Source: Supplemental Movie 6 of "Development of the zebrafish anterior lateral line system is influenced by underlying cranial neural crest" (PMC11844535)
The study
The authors image the developing head of zebrafish embryos to ask how the placode-derived anterior lateral line (sensory organs called neuromasts, plus their ganglia and nerves) relates to cranial neural crest cells.

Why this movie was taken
To follow the lateral line live after a treatment meant to kill neural crest. A Tg(sox10:NTRmCherry;cldnB:GFP) embryo was given 1.25 µM nifurpirinol from 9 hpf; nitroreductase turns this prodrug into a toxin inside expressing cells. Yellow: cldnB:GFP, membranes of lateral line, other placodes and epithelia. Magenta: sox10:NTRmCherry, neural crest cells, also expressed in the otic vesicle. Single panel, merged maximum projections from light-sheet (SPIM) microscopy, lateral view, anterior left, one volume every 10 min, stated as 33 to 55 hpf. The lens of the eye is visible. No printed clock or scale bar.

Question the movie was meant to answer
How do the lateral line primordia above and below the eye behave over time in an embryo treated to remove neural crest, and what do the magenta cells look like meanwhile?

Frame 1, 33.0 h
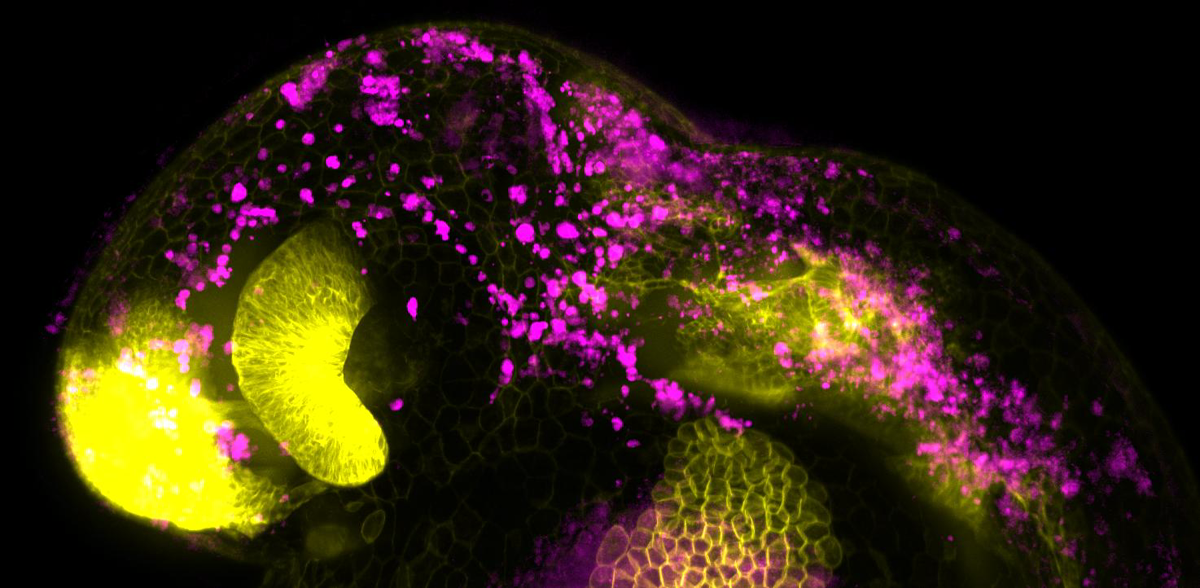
The anterior lateral line is a mechanosensory system built from cranial placodes. Its ganglion forms between eye and ear, while primordia extend above and below the eye and later deposit neuromasts, innervated by the ganglion's sensory axons. Cranial neural crest normally migrates through the same territory as cohesive streams, filling the pharyngeal arches and wrapping the eye as mesenchyme. The experiment asks whether the placodal tissue can still extend when nitroreductase turns nifurpirinol into a toxin inside sox10-expressing cells.

By 33 h the crest already looks heavily damaged. Instead of elongated, protrusive cells in streams, sox10:NTRmCherry marks scattered round bodies and fragments of mixed size over the head, behind the eye and around the ear, most likely dying cells and debris, some perhaps already inside phagocytes. One frame cannot exclude rounded survivors. No clean mCherry-labelled otic vesicle stands out, so the ear may be affected too.

The cldnB:GFP epithelia look largely intact: skin cells keep continuous borders, and the probable nasal retina retains its radially elongated cells around the lens. Behind the eye, GFP-positive strands reach forward from a placodal cluster near the ear, probably early lateral line tissue. No distinct primordium is yet evident above or below the eye.

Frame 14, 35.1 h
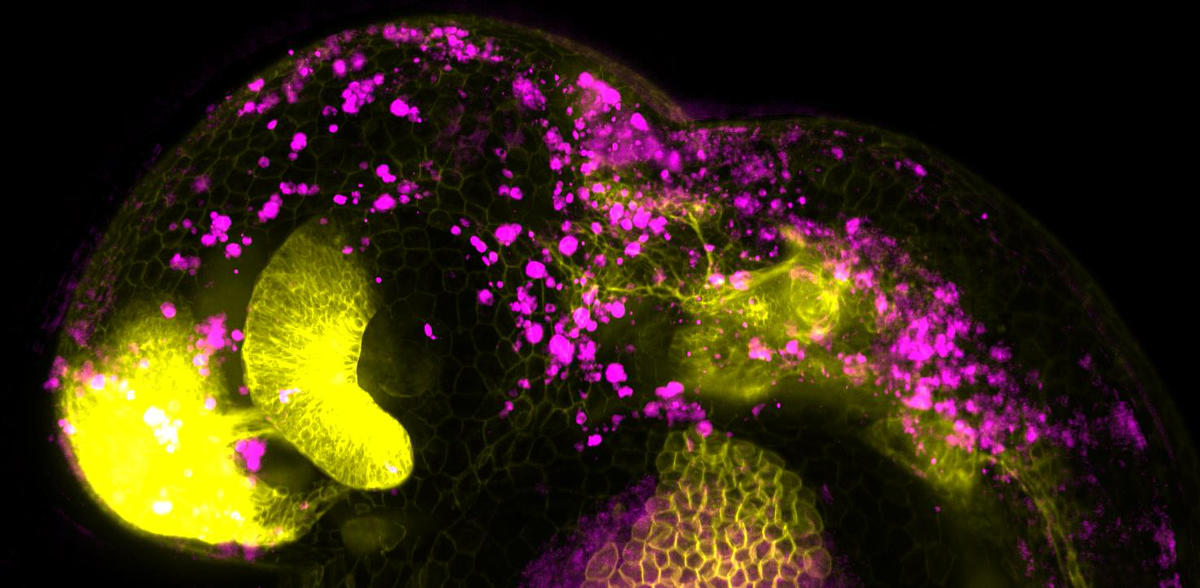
The mCherry-labelled remains are being gathered into larger bodies rather than removed, and the crest does not rebuild its streams. Over two hours large bodies above and behind the eye become more numerous, while small fragments do not decline and the total mCherry area there hardly changes. Beneath the ear, where an arch stream would run, one continuous streak rounds up into a lobed row by about 34.3 h, which suggests that some death is still under way. None of this resembles sheets or chains of migrating crest. Some bodies do move: one beside the lens changes shape from frame to frame as it drifts only a short way. That fits macrophages carrying engulfed mCherry debris, though the phagocytes themselves are unlabelled and a few surviving motile sox10 cells remain possible.

The cldnB:GFP tissue holds together. The strand from the ear now forks behind the eye into short upper and lower branches. A small bright cell cluster lies just in front of the ear and another sits above it on a thin stalk, probably early rosettes. A rounded, ring-like epithelium becomes clearer near the ear and may be part of a small otic vesicle. No primordium has clearly advanced above or below the eye, so whether extension is blocked or merely late remains open.

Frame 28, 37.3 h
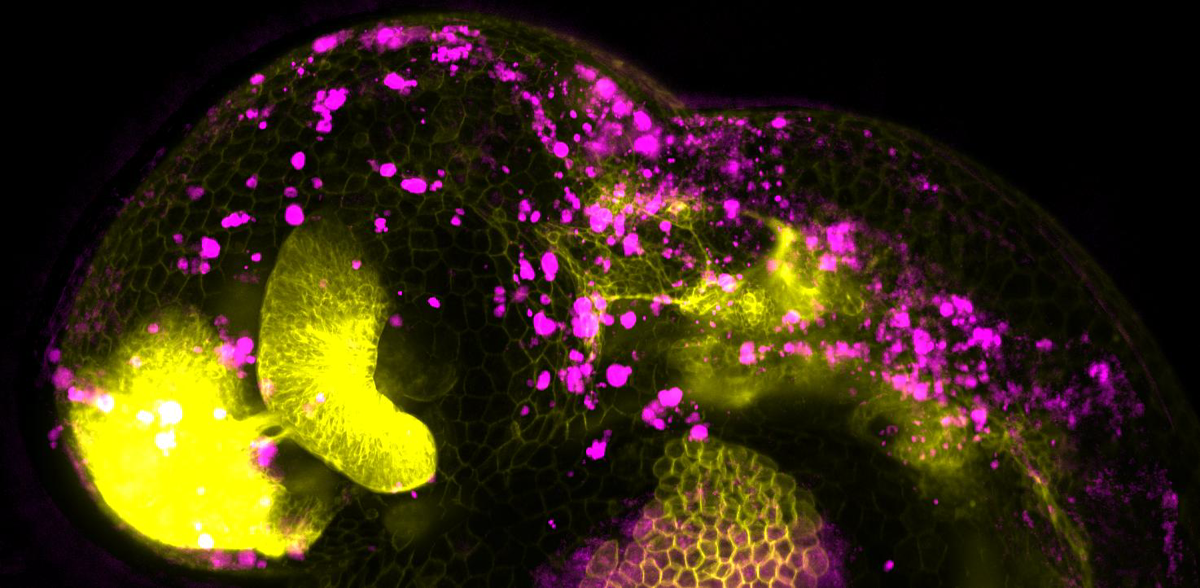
Clearance of the dead crest probably begins to show, with mCherry packed into compact bodies and its area above and behind the eye down by about a sixth since 35.1 h. Phagocytes probably gather the fragments. Behind the lens, one lobed cluster moves down to its lowest point by about 36.5 h, hovers there, then breaks into a row of beads that shifts back upward by 37.3 h, as if inside a crawling carrier. Smaller mCherry bodies also change position over the retina, though a projection cannot show whether they lie inside it. Still no streams or elongated crest cells reappear, so there is no sign of recovery.

The placodal tissue is dividing in two despite this loss. From about 36.2 h the forward GFP-positive strand ends behind the eye in an upper mesh of elongated cells, reaching toward the upper rim, and a narrow strip hanging down along the rear of the eye. These are probably the first supraorbital and infraorbital primordia, though neither runs along the eye yet. In front of the ear, small cells gather into a round cluster, probably a forming neuromast. The ring near the ear has become an irregular, bright peaked mass, so its identity as an otic vesicle is weaker; the epithelium may be folding or collapsing.

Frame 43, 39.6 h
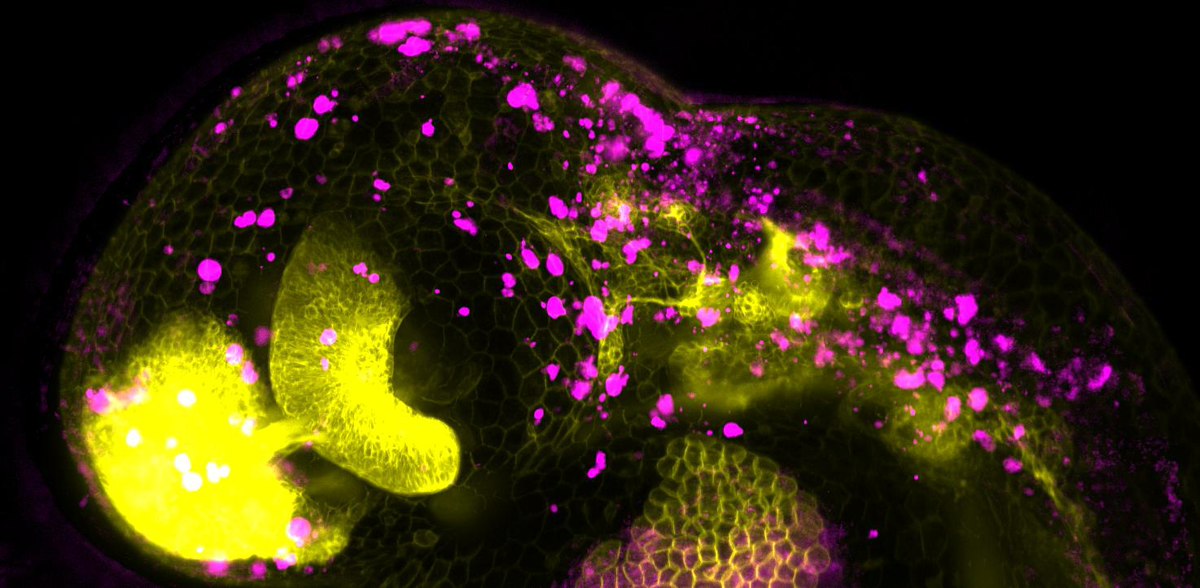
The placodal tissue keeps organising along its two probable primordia, despite the lost crest. Behind the eye, the loose cldnB:GFP mesh gathers into a brighter band slanting forward toward the upper rim, while the lower strip persists as a narrow column of small cells. They lie where the supraorbital and infraorbital primordia would start, though neither has yet run far along the eye. The strand back toward the ear persists, so the tissue stays connected to the probable ganglion region. Just in front of the ear a round rosette of small, tightly outlined cells is now distinct, and a smaller one sits above it on a thin stalk. They are probably the first neuromasts, so organ formation near the ear proceeds without visible crest streams.

Crest remnants keep consolidating into compact bodies, with fewer fine fragments behind the ear and no streams. Over the retina, one mCherry body reaches the front margin at about 38 h, lingers and stretches there, then moves inward mostly after 39 h, while another holds its place. This suggests an unlabelled phagocyte carrying debris beside stationary debris, although a surviving motile cell remains possible. The peaked mass near the ear changes little, so it gives no sign of a recovering vesicle.

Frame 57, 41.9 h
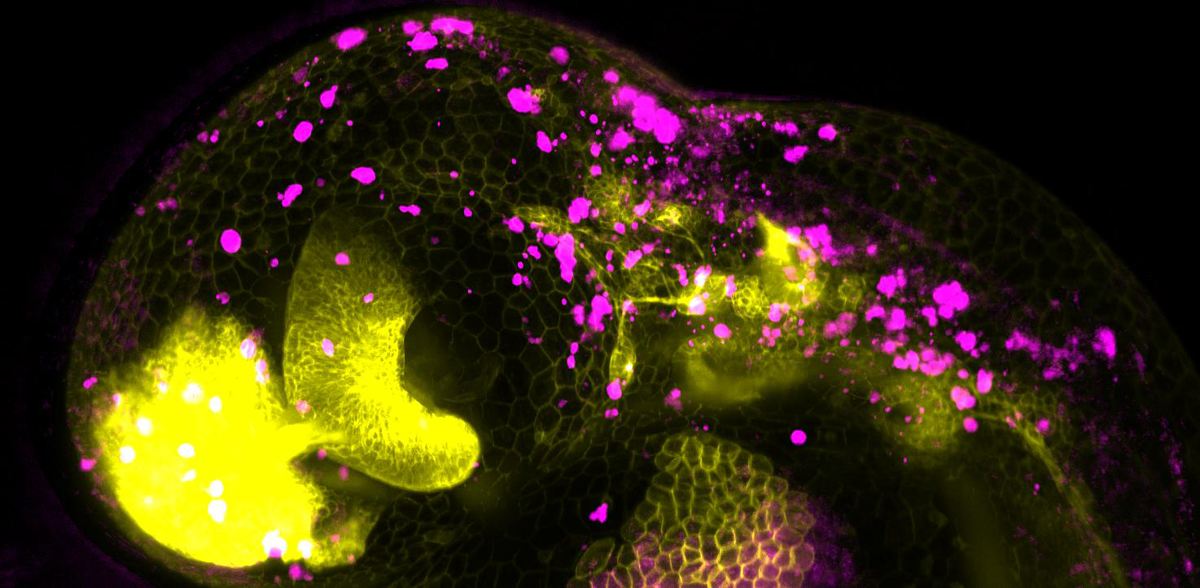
The placodal tissue is consolidating more than extending. The probable supraorbital primordium condenses at its front end: its loose, slanting cldnB:GFP strands give way to a brighter tip of tightly packed cells by about 41 h, but that tip barely gains on the eye. Below it, the strip I described earlier now reads as a short, teardrop-shaped cluster hanging by a thin strand from the tissue near the ear, and it shows no clear advance beneath the eye. Cells are probably tightening their contacts before migrating or forming a neuromast, although stalled extension without crest is also possible.

Crest remnants thin out along the lower rear margin of the eye, still without streams. Mobile bodies persist: one above the lens travels backward faster than the head shifts, while one below the ear moves backward until about 41 h, then pauses. Such stop-and-go movement suits debris-laden phagocytes, but surviving sox10 cells cannot be excluded.

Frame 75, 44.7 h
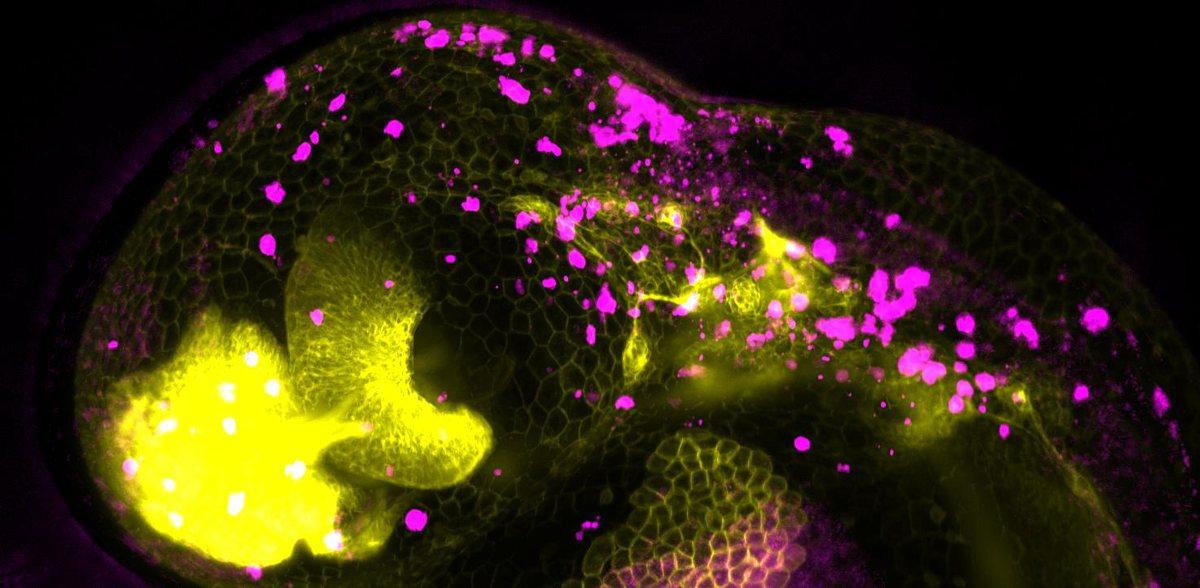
The lower placodal tissue is now maturing in place rather than migrating. The teardrop cluster behind the eye broadens into an oval rosette of cldnB:GFP-outlined cells by about 43.8 h, still hanging from its thin strand and gaining no ground beneath the eye. Such apical gathering is how neuromasts form in other lateral lines, so this is probably a neuromast or a stalled infraorbital primordium. The front tip of the upper group edges only slightly forward. Behind the ear, a second GFP-positive node with radiating strands sharpens from 43.3 h, possibly another placodal organ.

The crest remnants stay in disposal mode. Behind the ear, diffuse mCherry clouds resolve into round bodies, and a lobed clump shifts forward until it meets its neighbour. One body below the eye splits into small pieces between about 43.3 and 43.8 h, while another emerges beneath the nose and moves backward. Phagocytes handling debris explain most of this, with late-dying cells possible.

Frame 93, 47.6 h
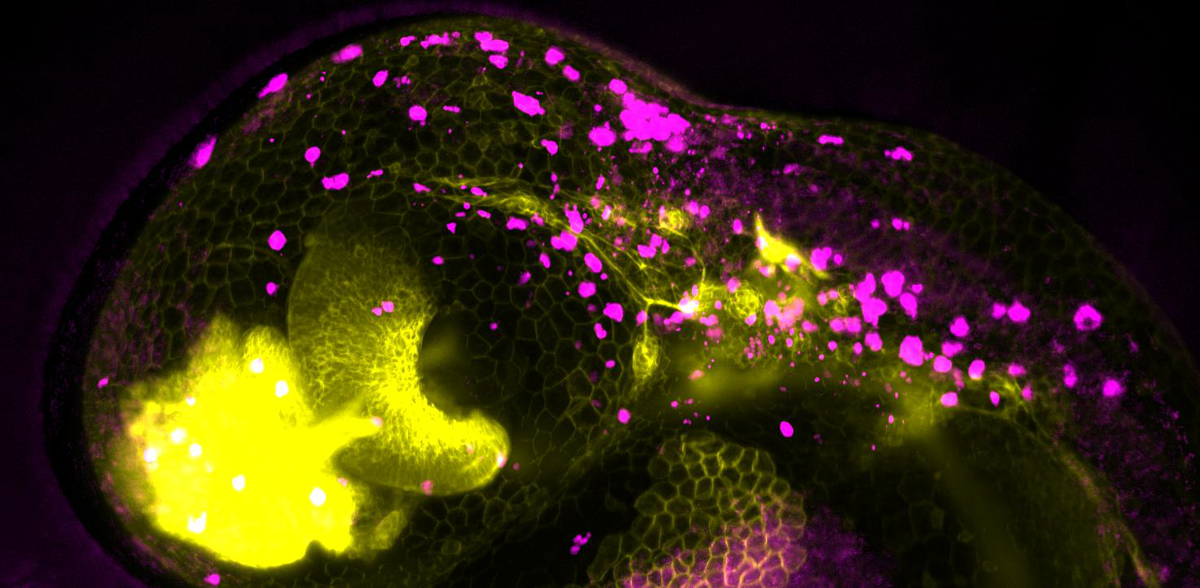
The supraorbital primordium is now extending, which weakens my earlier suggestion that crest loss had stalled it. From about 45.5 h thin strands of cldnB:GFP-positive cells run forward from its compact tip along the eye's upper rim, with a second strand forming above the first. Their fronts gain about three skin-cell widths on the branch point behind the eye by 47.6 h, mostly after 45.7 h, while the compact group itself gains only about one. Directed collective migration is likely, with the group being left behind much as proneuromasts are left by posterior lateral line primordia, and it proceeds here without crest streams.

The lower cluster stays in place, so infraorbital extension still lags. The branched GFP-positive process still links the probable ganglion to both this cluster and the upper group, as it has since the fork formed; it could be a nerve or a trailing chain of placodal cells. Behind the ganglion, a round rosette persists, as does a smaller ring above it; both are probably neuromasts.

Remnants behind the ear split from fused clumps into separate round mCherry bodies, consistent with continued phagocytic handling. Some bodies along the front of the head look elongated, so a few motile sox10 survivors remain possible.

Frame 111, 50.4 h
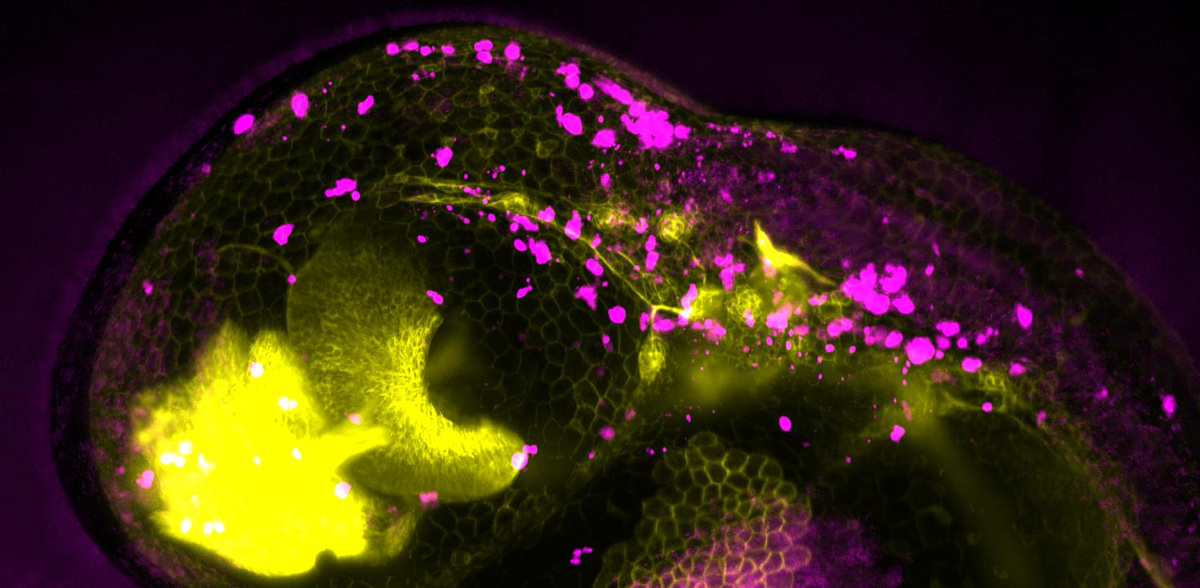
The supraorbital primordium keeps extending, then slows as it shifts toward organ formation. Its two thin, roughly parallel cldnB:GFP-positive strands gain about two more skin-cell widths along the eye's upper rim, mostly before 49.5 h. Behind their fronts, the former compact tip rounds into a swelling that gains less than one cell width, probably a proneuromast settling out as the front moves on. The upper strand also carries a small cell group near its front at about 49 h, which stretches out again by 50.4 h, so no second organ is clearly set down. The smaller ring near the ear sharpens into a bright rosette, which supports neuromast maturation there. The lower cluster still hangs from its stalk without advancing, so the infraorbital side remains behind. A thin curved process in front of the eye becomes clearer from about 48.5 h; it may be a nerve branch, but its origin is not visible.

The mCherry remnants remain mobile without rebuilding streams. A pair over the retina travels to the lens margin by 48.5 h, then stops, while separate bodies behind the ear gather into a clump. Phagocytes shuttling debris remain the likeliest cause, although surviving motile sox10 cells are possible.

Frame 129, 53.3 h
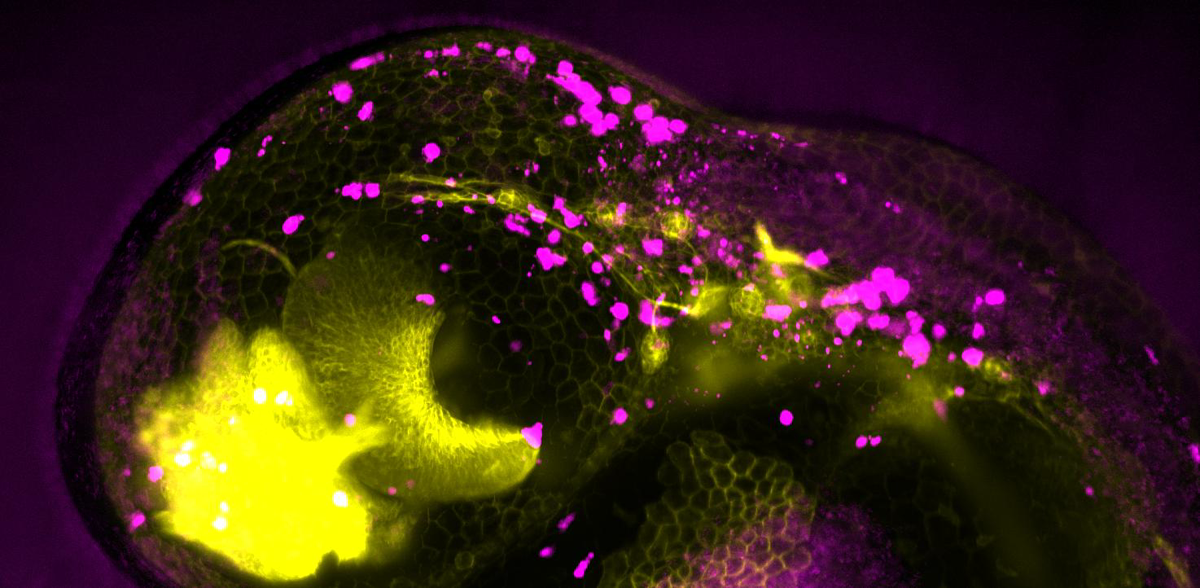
The placodal tissue has largely stopped advancing and is now settling. The supraorbital strands still run along the eye's upper rim, but their front gains little beyond the head's own shift, and the compact swelling behind the tip nearly holds its position. The rosettes near the ear also keep their small, tightly outlined cldnB:GFP cells, as expected of neuromasts maturing in place. The lower cluster hangs from its stalk with no infraorbital advance, so that deficit now looks more lasting than a short delay. Crest loss or direct drug damage could each explain it. The bright peaked mass keeps its rear tail, partly covered by debris, and beneath it a small round epithelium with a brighter centre is now distinct. This may be a remnant of the otic vesicle, which would mean that the ear is reduced rather than absent.

The crest remnants are still being redistributed. The dense clump over the hindbrain breaks into separate mCherry bodies from about 51.4 h, while those behind the ear spread and regather. Below the eye, a small body leaves the edge of the yolk epithelium at about 51.5 h, crosses open space and joins a stationary elongated body by 52.5 h. Such directed travel suits a debris-laden phagocyte, but a motile sox10 survivor could do the same.

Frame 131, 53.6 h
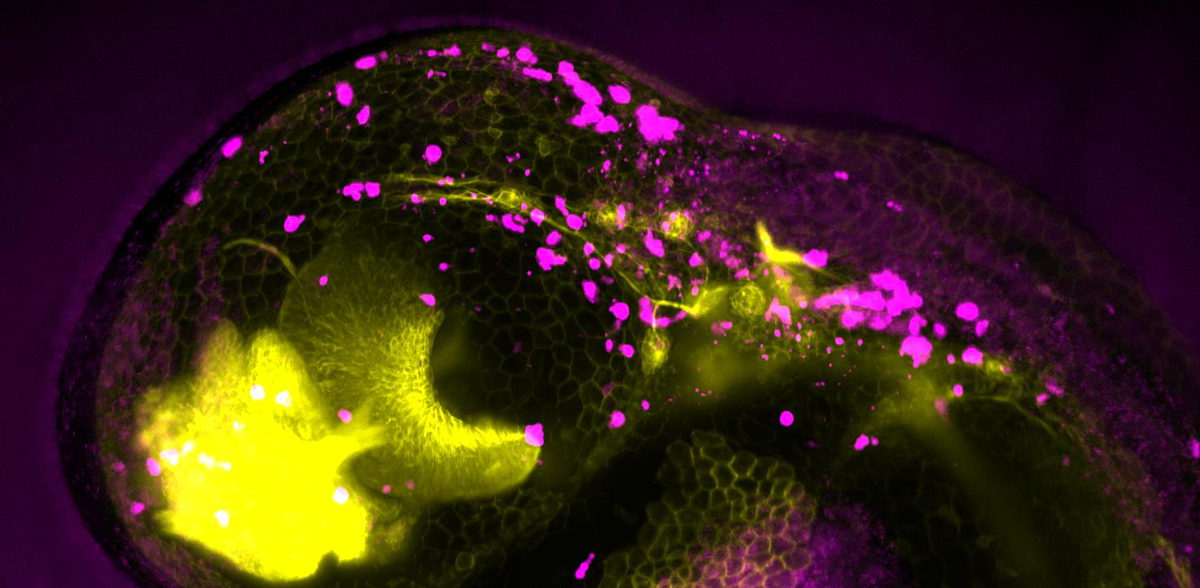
The placodal tissue holds its pattern over these 20 minutes, while the crest remnants keep being handled. The supraorbital strands gain no ground along the eye's upper rim, and the lower cluster still hangs from its stalk, with no infraorbital extension. The rosette near the ear keeps its small, tightly outlined cldnB:GFP cells, consistent with a neuromast maturing in place, though hair cells and innervation are not shown.

Behind the ear, the mCherry clump spreads forward as its lobes merge into a longer band, and a separate body behind it moves toward the ear. Just below the rosette, a compact remnant becomes lobed and irregular, and over the hindbrain two neighbouring bodies join. Such quick reshaping fits debris inside crawling phagocytes, which are unlabelled. A few motile sox10 survivors could look similar. No crest streams return, so the supraorbital train extended here without visible streams, although earlier crest influence and scattered survivors are not excluded.

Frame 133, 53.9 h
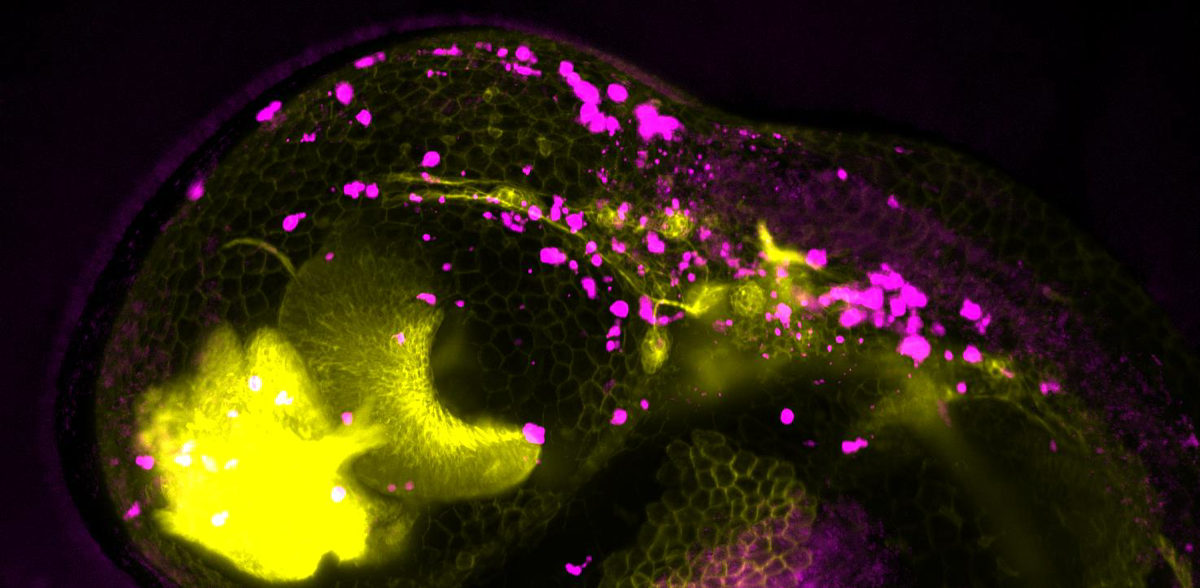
The placodal tissue keeps its layout while the crest remnants continue to be reshaped. The mCherry bodies all vanish at 53.7 h and mostly return in place 10 minutes later, so this is a gap in acquisition or display, not clearance.

That gap exposes cldnB:GFP structures the debris had obscured. Fine strands run from the probable ganglion into the supraorbital train, which carries a compact swelling, with two small rosettes nearer the ear. This supports a connected set of maturing neuromasts and perhaps nerve branches, though GFP alone cannot separate axons or glia from placodal cells. The lower cluster still hangs from its stalk, without infraorbital extension.

Behind the ear, the band of remnants loosens into separate lobes, weakening any reading of lasting fusion. A body at the front of the head probably shifts dorsally and elongates, while one below the eye becomes beaded. Debris-laden phagocytes fit best; a few motile sox10 survivors remain possible.

